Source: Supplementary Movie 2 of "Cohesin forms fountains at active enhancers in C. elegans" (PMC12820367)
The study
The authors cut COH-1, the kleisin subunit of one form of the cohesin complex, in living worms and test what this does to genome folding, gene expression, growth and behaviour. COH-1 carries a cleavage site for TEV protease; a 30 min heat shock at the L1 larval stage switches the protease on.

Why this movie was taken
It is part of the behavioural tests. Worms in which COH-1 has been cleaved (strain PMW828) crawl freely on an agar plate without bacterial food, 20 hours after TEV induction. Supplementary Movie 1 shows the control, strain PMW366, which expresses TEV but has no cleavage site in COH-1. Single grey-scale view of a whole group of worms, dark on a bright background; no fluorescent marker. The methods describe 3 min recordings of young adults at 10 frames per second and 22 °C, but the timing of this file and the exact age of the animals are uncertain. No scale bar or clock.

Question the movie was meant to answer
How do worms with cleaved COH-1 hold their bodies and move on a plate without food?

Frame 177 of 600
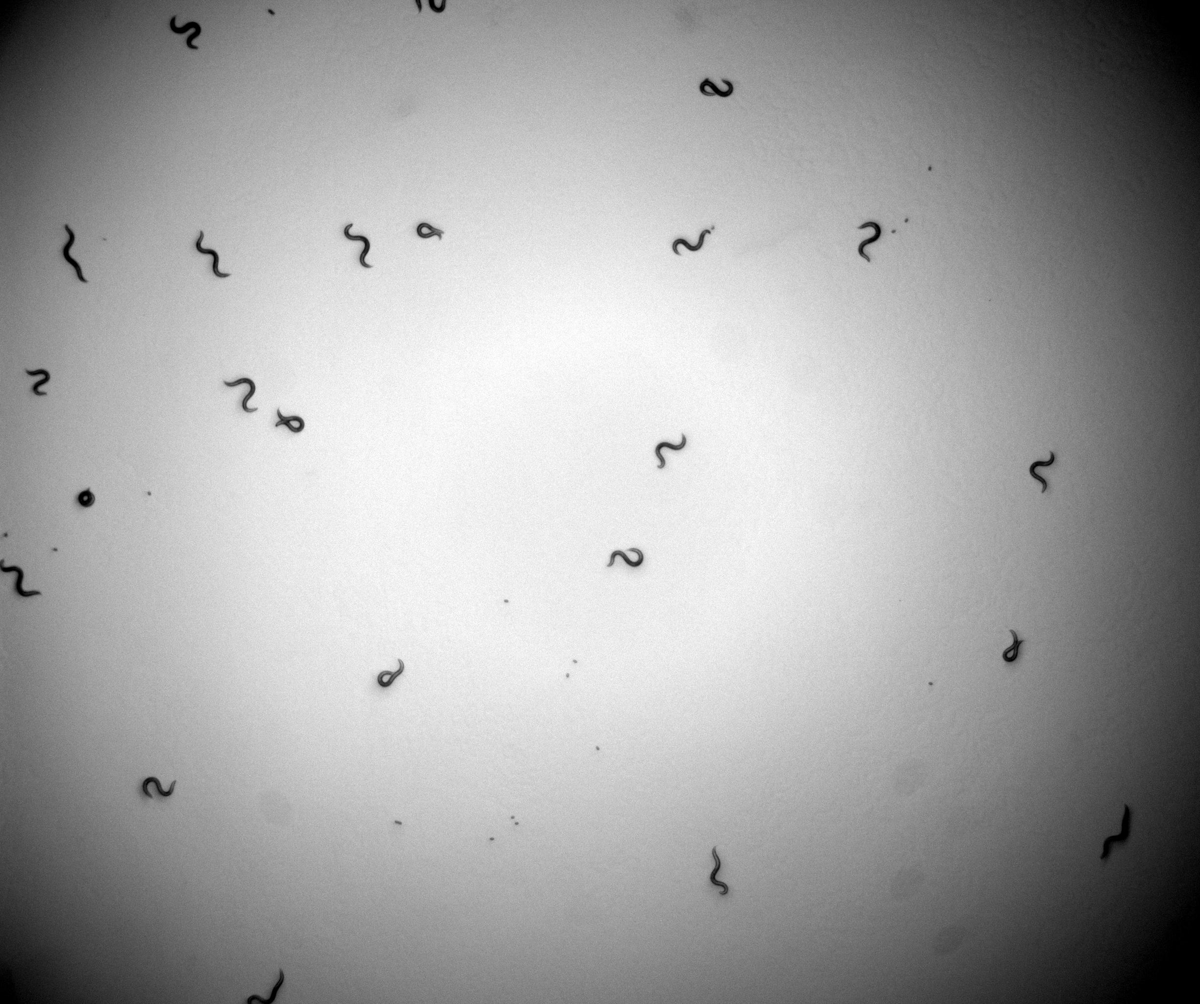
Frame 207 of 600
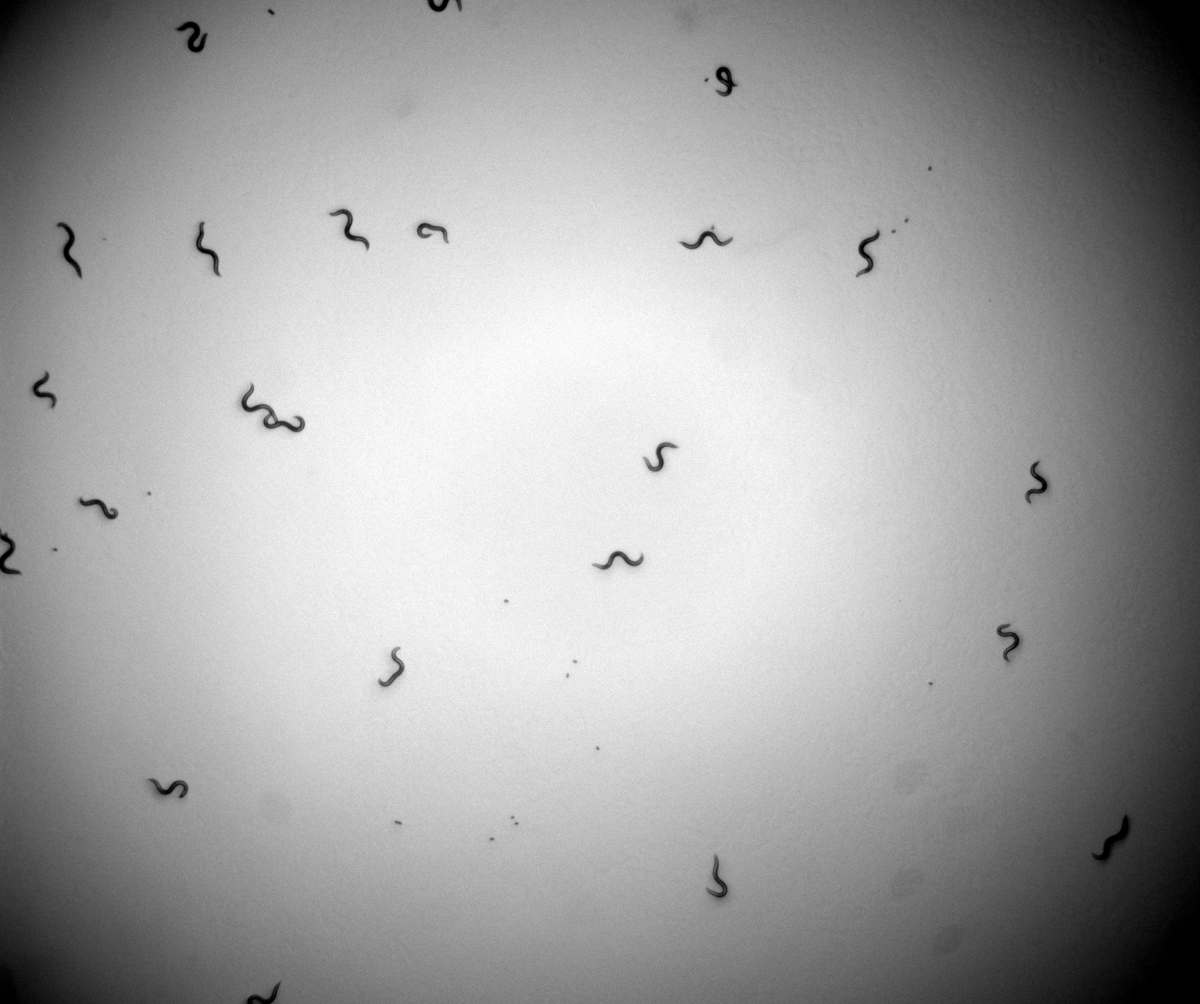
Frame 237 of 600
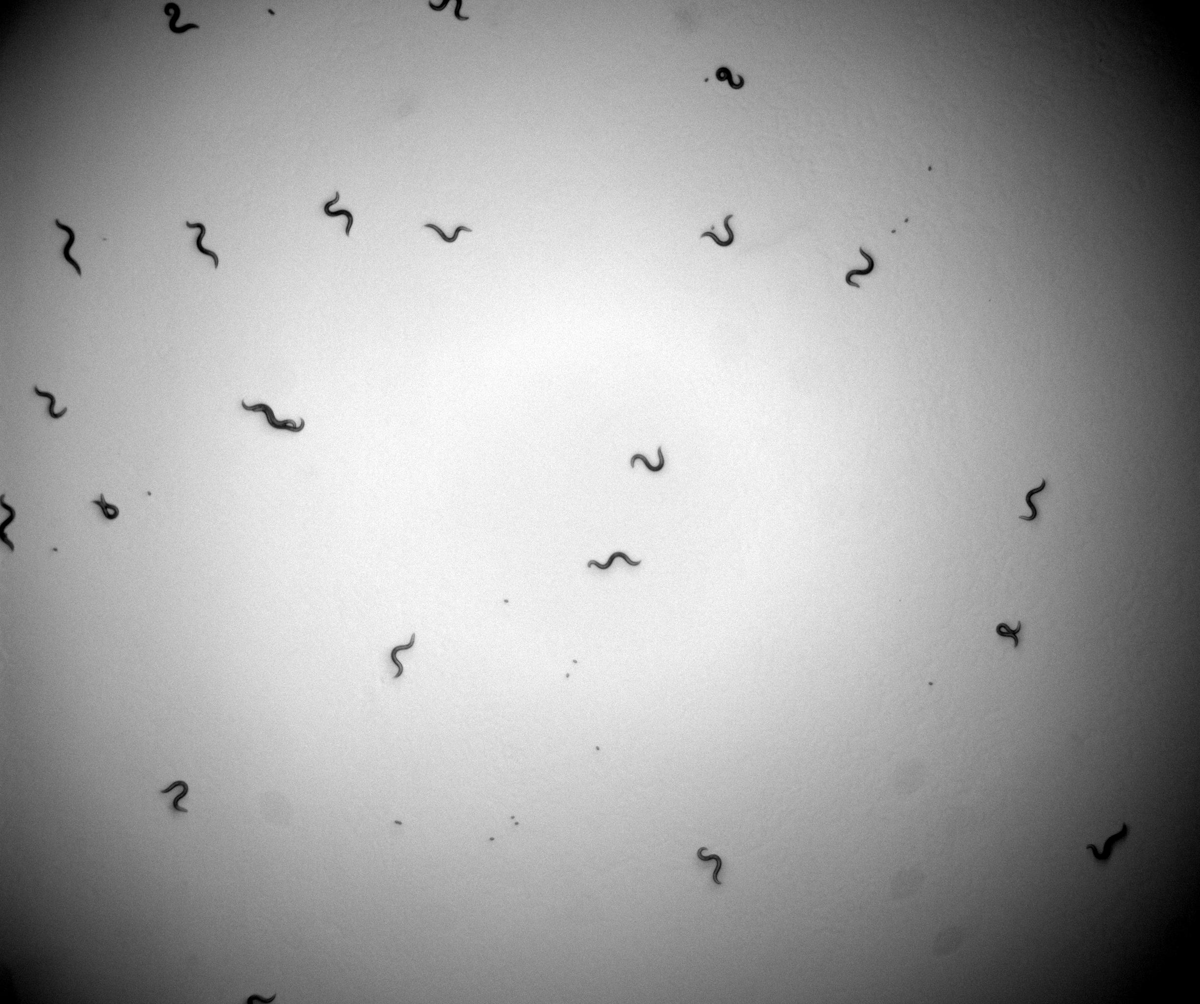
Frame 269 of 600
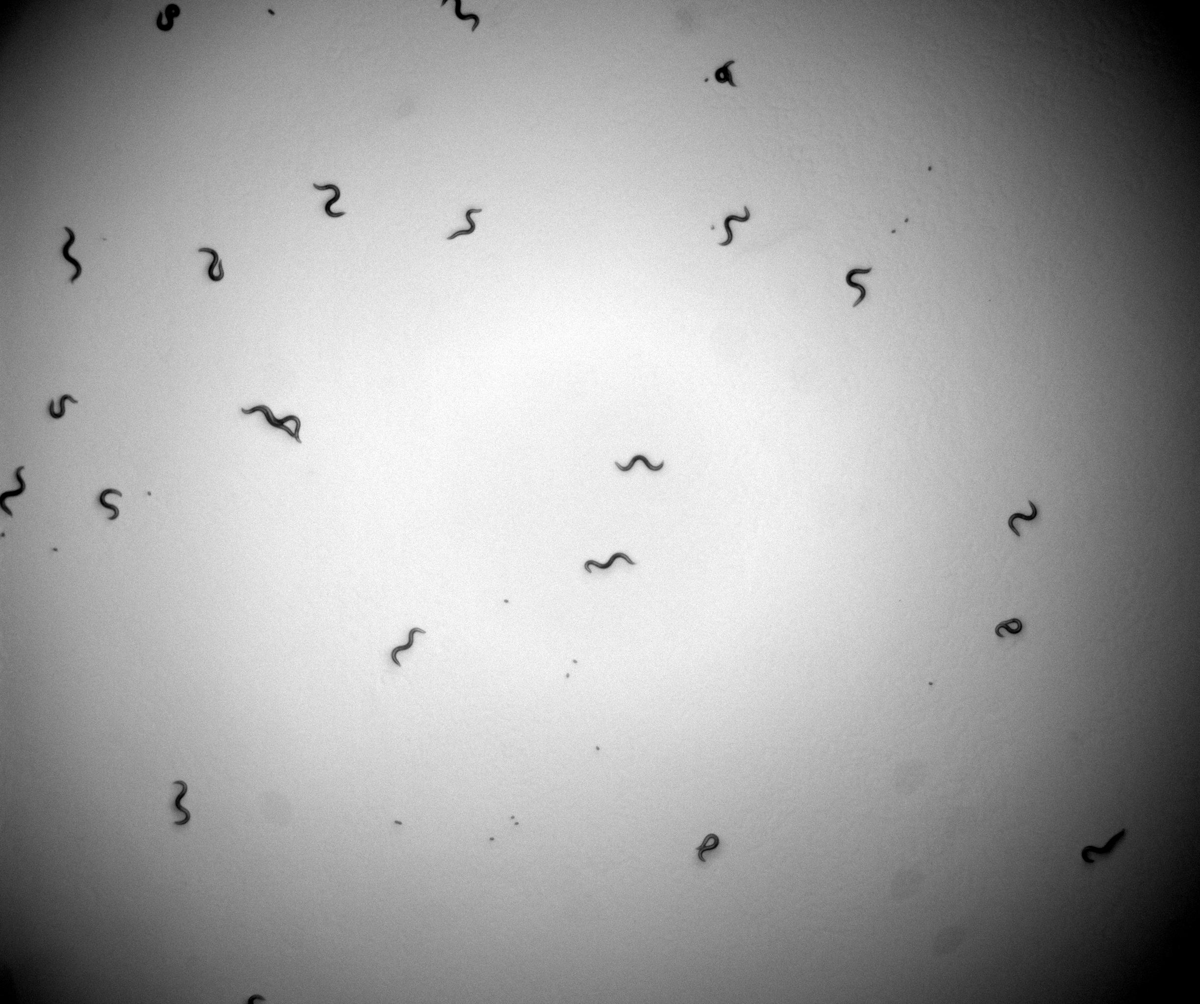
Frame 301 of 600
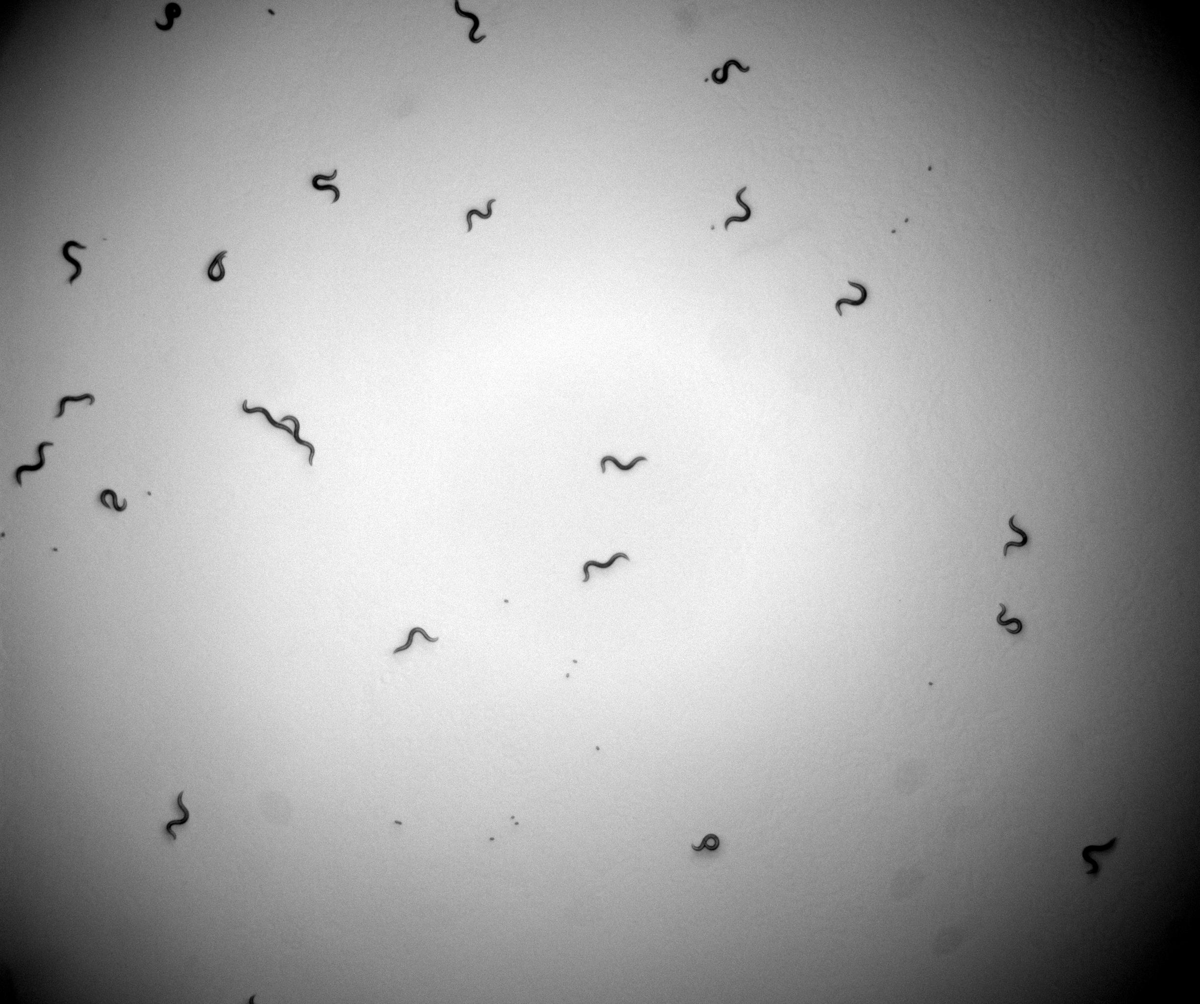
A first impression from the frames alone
Complete coils are held long but released within about half a wave cycle. Seen: three fully wound coils open fast after long holds. The left-edge worm is a ring at frame 177, pushes one end out by 188 and is an open wave by 206. It is a ring again at 481 and open by 513. The upper-left worm is compact at 564 and open with a hook by 581-583. Each exit takes about 20-35 frames, near half of the roughly 60-frame wave cycle measured for these worms, whereas the two left-edge coils lasted about 85 frames or more. Inference: the slow step is probably the decision to start the next bend; once started, the bend seems to run at its usual speed. That points to a delayed or missed switching signal more than to stiff muscle, fatigue or slow relaxation, which should make unwinding slow too.

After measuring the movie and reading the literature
Tightly curled worms wind slowly, open quickly
In one movie, two worms lacking COH-1 wound themselves slowly into full rings three times and opened each in about 10 to 27 frames, but only two of these three openings were clearly livelier than the same worm's ordinary movement.

Limits first. The cause of the long coils cannot be tested here: there is no neural, muscle or force recording, head and tail are unmarked, and the sample is three full rings in two worms of one movie. The fair test of 'faster than usual' came out for the claim in only two of the three.

The three openings named by the first reader are real and continuous. The account of the hold needs correcting. A worm makes a partial coil, then slowly draws in the protruding end over many tens of frames. The closed ring itself lasts only 14, 39 and about 21 frames. The body is nearly still for much of this, yet in two of three coils an end pokes out and withdraws before the real exit.

The opening takes about 10-27 frames. Compared with all other windows of the same worm, two openings are exceptional (100% and 94%) and one is ordinary (75%). Opening is livelier than entry in all three rings, but in only 11 of 30 coil-like dips. In absolute terms, two of the three opening rates are close to those of control dips, and one is clearly higher. Exit time does not grow with hold time (p=0.31), which passes the first reader's refutation test, but entry and exit times are equal overall and some dips open slowly.

The control shows no full ring, and compact postures fill 0.7% of worm-frames against 18%. One control coil ends in a sudden head flick, so abrupt release is not special to cleaved worms. The control wave is also about 2.8 times faster, so part of the long hold is a slow rhythm.

For these three rings, tired or slowly relaxing muscle is a poor explanation. A missing start signal is possible but does not account for the failed attempts; trapping of the head fits about as well as a neural delay. My preferred reading, inferred, is a head-centred coil that stalls the body wave and ends like an omega turn.

The paper shows looped posture, low speed and altered omega turns, without coil timing. Static coils that are not easily released are already published for unc-8(gf) and unc-3. What is left as new is the COH-1 setting and a small, uncertain observation on failed and successful exits.

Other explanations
1. Mechanical trapping (body overlap or water film) with snap release: about 0.2. For: aborted pokes; two lively exits; abrupt, blurred control flick. Against: winding continues during the hold; one of three exits is not lively. Untested: force or adhesion.
2. Delayed switching signal, then normal speed (first reader): about 0.15. For: hold and exit times unrelated in 30 dips; the first left-edge exit is at ordinary speed; opening rates of two of three are close to control. Against: two of three exits exceed ordinary activity; attempts begin and fail. Untested: neuron and muscle calcium.
3. Merely a stretched omega turn in a slow wave: about 0.1. For: the cleaved wave is about 2.8 times slower. Against: near-stillness followed by opening at control-like rates is not a uniformly slowed cycle.
4. Stiff, tired or slowly relaxing muscle: below 0.05 for these three coils; not excluded for dips that exit slowly.
5. Video or tracking artefact: excluded for the three coils.

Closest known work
PMC4595081 (opened) is nearest: coiler mutants at 10 frames/s, coil durations, 'a static posture that is not easily released', locking in unc-8(gf) and unc-3, head-centred spirals in unc-8(gf) and unc-122. Same: long, nearly static anterior coils. Left as new: the setting (COH-1 cleavage), aborted pokes, and exit timing compared with hold; I read only part of that paper, so the last may be there.
PMC5030097 (passages opened): wild-type omega and delta turns; same coil-and-exit type of movement, no long-held mutant coils in the passages read.
PMC3614513 (passages opened): the head slides along the ventral side in omega turns; same geometry, touch-evoked, ser-2.
PMC5962631 (abstract only): MAU-2 in HSN maturation; no coil dynamics in the abstract.

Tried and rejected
Rejected my own claim that fast exit belongs to the deepest coils only: track 15 (0.213), a track 1 dip (0.207), track 22 (0.204) and a track 13 dip (0.218) match or exceed the first ring's 0.196. Rejected the comparison with each worm's median as unfair and replaced it with matched windows. General entry/exit asymmetry: none (p=0.91). Exit peak against depth or duration: no relation. Tracks 10 and 14, long coils without full rings: exit peaks rank at 63% and 72% of their own windows. The hole detector misses small blurred ring centres, so extent over body length was used. Corner and merged worms were filtered by area and length.

